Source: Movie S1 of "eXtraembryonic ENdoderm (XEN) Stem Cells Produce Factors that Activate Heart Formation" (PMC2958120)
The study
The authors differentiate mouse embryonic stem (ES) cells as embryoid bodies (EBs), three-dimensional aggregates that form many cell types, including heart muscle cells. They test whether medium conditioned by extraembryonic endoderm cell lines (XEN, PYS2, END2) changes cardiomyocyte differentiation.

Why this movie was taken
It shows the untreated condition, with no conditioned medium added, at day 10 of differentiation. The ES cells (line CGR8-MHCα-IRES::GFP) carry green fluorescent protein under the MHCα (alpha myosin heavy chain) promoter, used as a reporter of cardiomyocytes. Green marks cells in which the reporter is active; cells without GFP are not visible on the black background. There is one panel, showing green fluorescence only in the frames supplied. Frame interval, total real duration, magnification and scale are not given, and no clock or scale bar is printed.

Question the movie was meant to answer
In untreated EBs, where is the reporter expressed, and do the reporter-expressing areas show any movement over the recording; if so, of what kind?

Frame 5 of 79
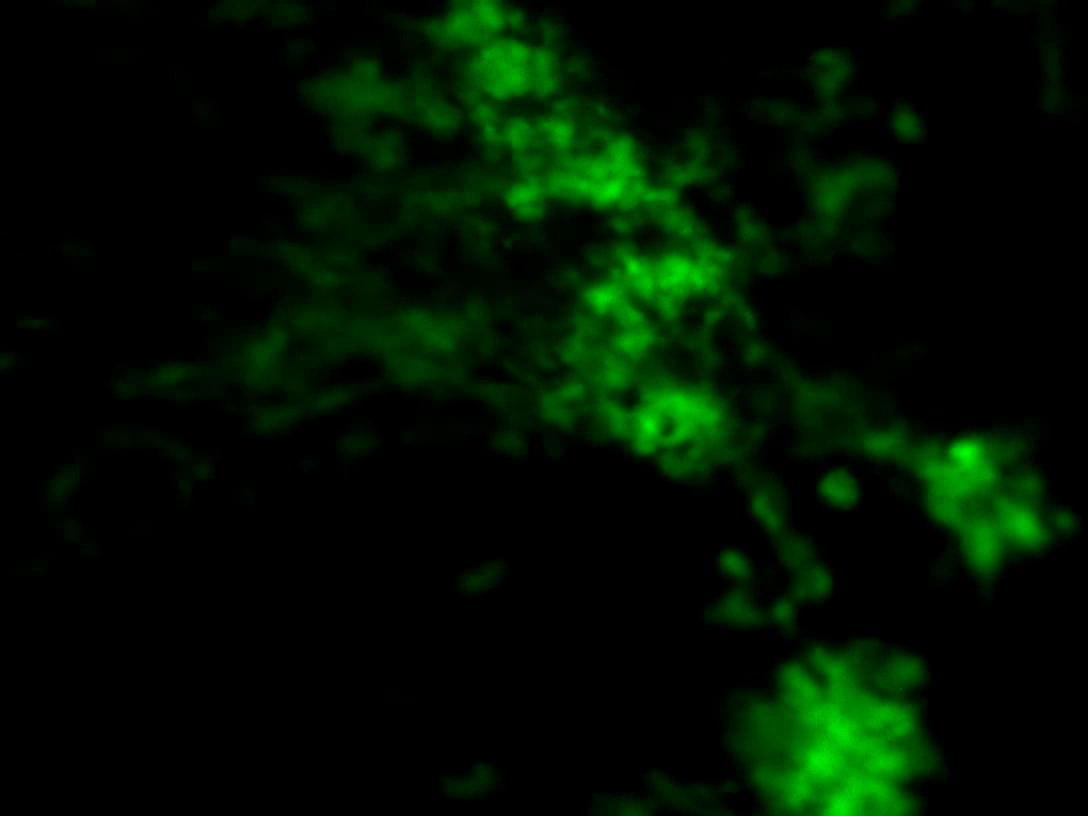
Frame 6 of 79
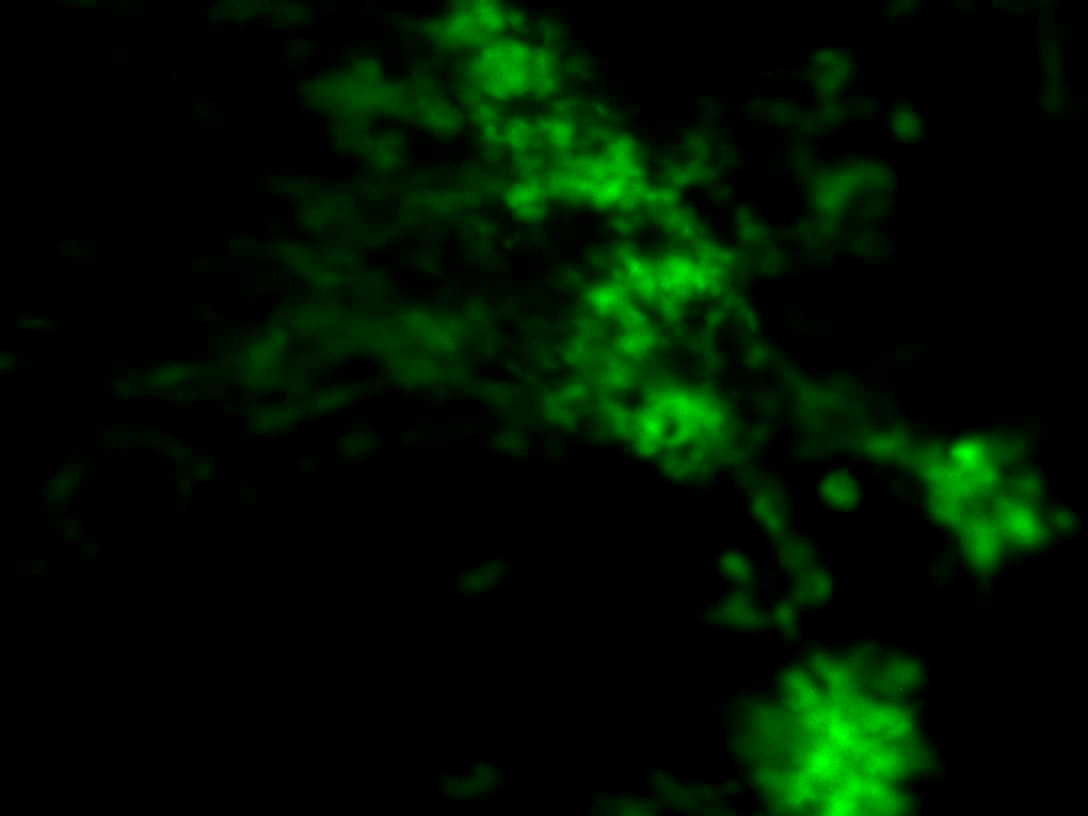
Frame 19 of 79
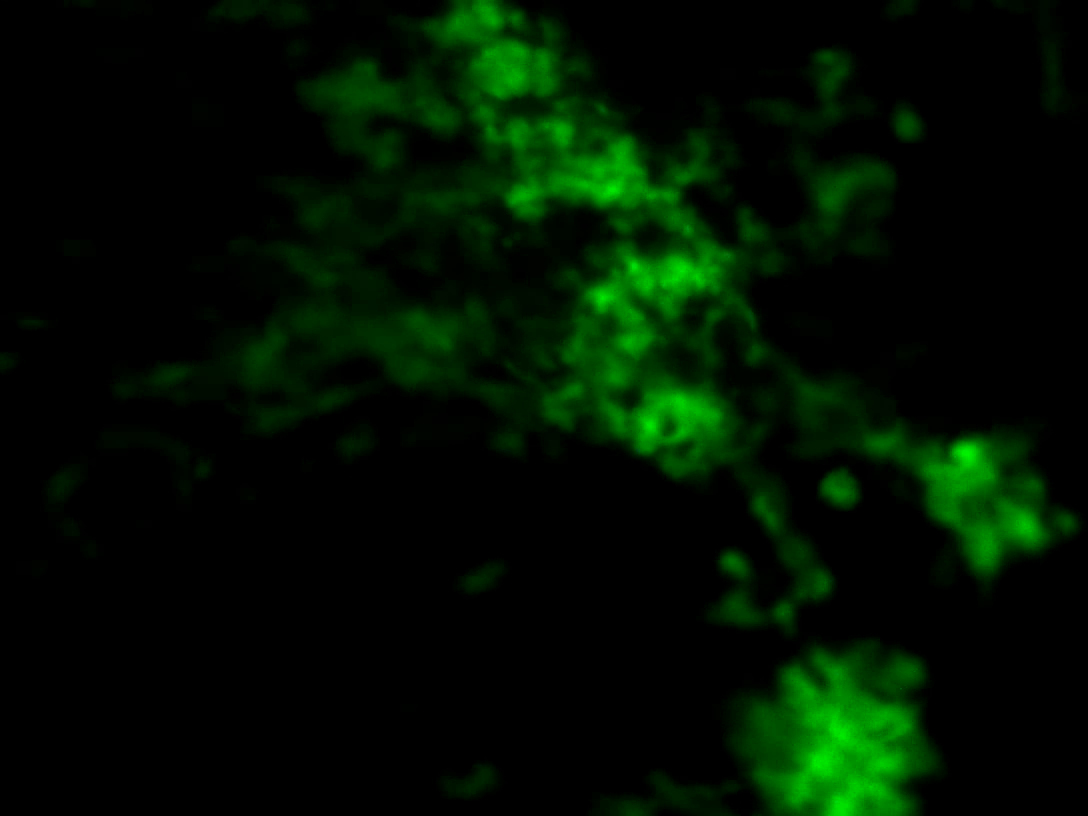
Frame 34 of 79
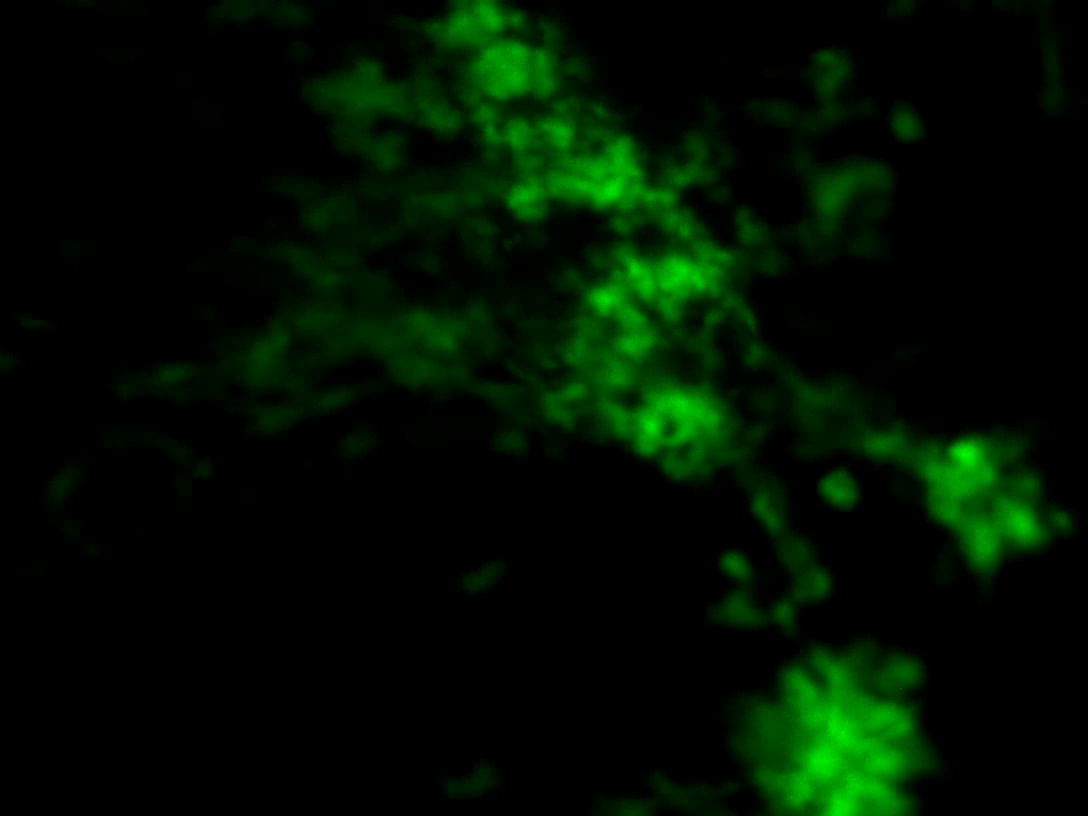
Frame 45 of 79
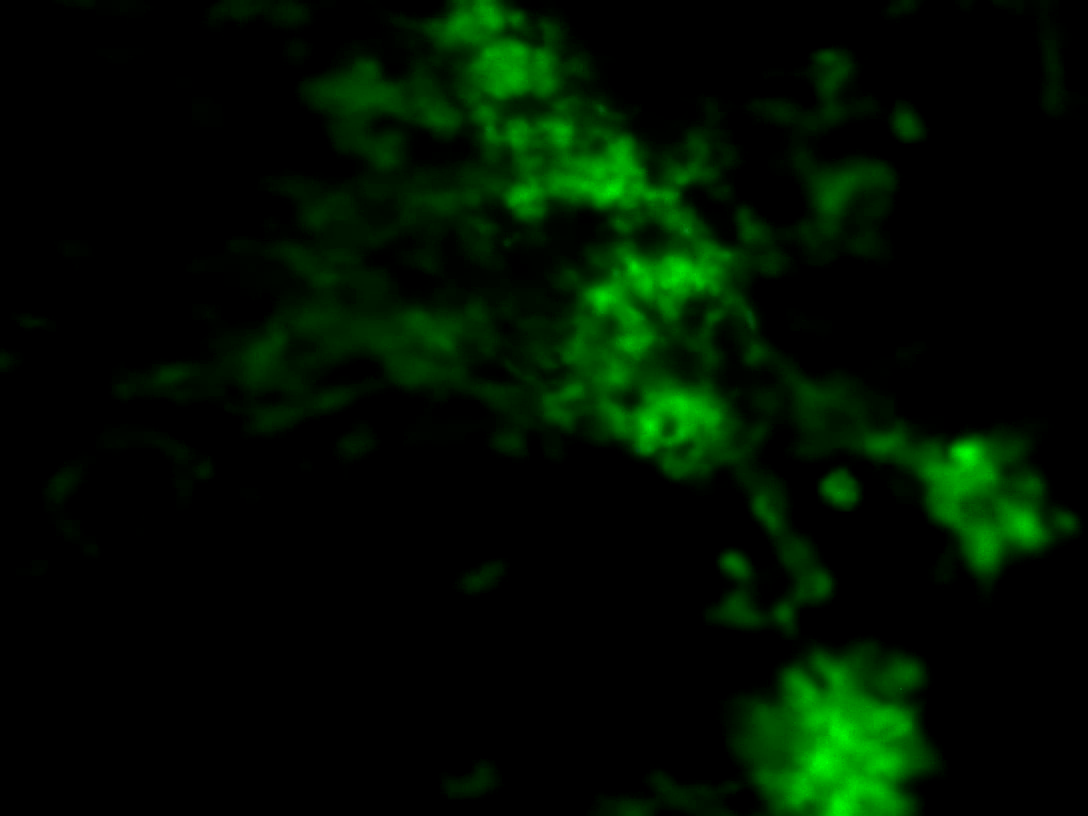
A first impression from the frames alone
The two clusters beat one-to-one with a fixed order, although no continuous reporter-positive bridge joins them. The bridged cluster shortens first and the large cluster follows within about a frame (5-6, 54-55, 74-75), and they stay one-to-one through the change of interval. The reporter-positive strand ends short of the large cluster. Independent pacemakers would be unlikely to change interval together. Inference: the link runs through cells without visible GFP, as electrotonic conduction through non-muscle cells or as stretch that triggers the follower. Known from other work: fibroblasts can couple heart muscle cells electrically with slowed propagation.

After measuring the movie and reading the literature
Two heart-cell clusters beat together, nearly touching
In this one stem-cell movie two glowing heart-cell clusters contract together on all 17 full beats, the lower one always slightly late, but a glowing strand reaches almost to the lower cluster, so the movie cannot show that cells without the glow carry the link.

The reader saw two reporter-positive clusters beating one-to-one in a fixed order, and inferred a link through cells without GFP because the visible strand stops short. The timing holds. The gap is too small and too poorly shown to carry the inference.

What cannot be shown. The movie has no electrical signal, no brightfield view and no known frame interval, so the route and speed of the link are untested. A test I could run, whether delay grows along the strand, came out flat: the tip is no earlier than the bottom cluster, and that cluster's top is no earlier than its lower part. The strand may simply be pulled.

Timing. Both clusters shrink by 8-9% in area at each beat, against about 0.25% scatter at rest, so neither is merely towed. All 17 full beats appear in both. The bottom cluster is later than the right cluster in 17 of 17, by about 0.25-0.28 frame with two measures, and still in 14 of 14 after dropping beats near possible compression keyframes. The lag does not drift, so independent pacemakers are very unlikely. The shared change of interval adds little, because irregular frame timing would do the same.

Limits of the order. Only the bottom cluster is consistently late. Right and upper body show no fixed order (7 of 17), and right against core depends on the measure (17 of 17 by motion, 7 of 17 by strain). One fit even placed the core after the bottom cluster. Tile lag correlates with image row, although the early right cluster and the late strand lie at similar heights, which a row-by-row readout does not explain.

The gap. Brightened, the strand tapers to a tip about 9-16 pixels from the bottom cluster, with faint signal across in 76 of 79 frames. One glowing blob is about 50 pixels wide. The cluster also continues off the frame.

Reading. These two clusters most probably belong to one coupled piece of heart muscle, with a small delay. Ordinary muscle in the strand, another plane or off-frame is the likeliest route, but GFP-negative relay and stretch are not excluded; both have precedents in engineered systems.

Source. The passages read say all rhythmically contracting cells expressed the reporter and cite this movie. Seven figures opened plot no beat timing. Movie S2 has four beats in a continuous sheet and cannot test a gap.

Verdict: synchrony and the order of this pair confirmed in one movie; unbridged gap not confirmed; route undetermined. Low interest.

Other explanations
(1) Electrical relay by GFP-negative cells across the notch: a weak notch remains, and fibroblasts can do this on a chip (PMC3123623); nothing in the movie shows such cells. About 20%.
(2) Stretch-triggered follower: clusters are mechanically joined; precedent in spheroids (PMC8313529); drag and trigger cannot be separated. About 10%.
(3) Independent pacemakers: no drift over 17 beats. Under 3%; the shared interval change adds little because irregular frame timing would also produce it.
(4) Common-pacing by motion of the dish or by an unseen common source: internal strain excludes plain dish motion; a common source off frame stays possible and would still be coupling.
(5) Timing artefact, about 3%: a row-by-row readout does not fit because right (y about 500) is as early as or earlier than upper body while the strand at similar height is late. But tile lag does correlate with image row (r = 0.63), which is evidence this way. Keyframe-adjacent beats removed: 14/14 still positive.
(6) Towing of one cluster by the other: both shorten 8-9% internally. Under 2%.

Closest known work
Nearest opened: PMC3123623 (passages): cardiomyocytes and networks joined by fibroblasts synchronise with a delay that grows with fibroblast number; same idea as the proposed link, but a designed chip, electrical recording and known cells in the gap. PMC8313529 (passages): non-touching spheroids synchronise mechanically; cites earlier synchrony within a cluster and between two clusters. PMC4710702 (passages): regional calcium synchrony within human iPS clusters. PMC8633008 (passages): beating areas of mouse EBs by video; no inter-area lag in the passages read. PMC8178324 not opened (opening only): clusters share one beating interval. Left as new: only this particular instance, a sub-frame lag between two GFP areas of one untreated EB movie; no new principle.

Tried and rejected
Earlier reading that excitation travels down the strand: withdrawn as a finding, since lag is flat along it and the cluster's top is not earlier than its lower part. Reading that the right cluster leads the whole field: withdrawn; only the bottom cluster is consistently late. A field-wide graded order is seen in motion tiles but not in areal strain, where core and right do not differ consistently (7/17). Rigid phase correlation alone: replaced by strain. Lag varying with interval: not claimed (sub-frame sampling). Parametric strain fit for core: it put core after bottom, against the other two measures; waveform differs, so its absolute value is not used. Movie S2 tile lags too noisy. First plotting script failed and was rerun. Searches in checks gave no closer EB paper.

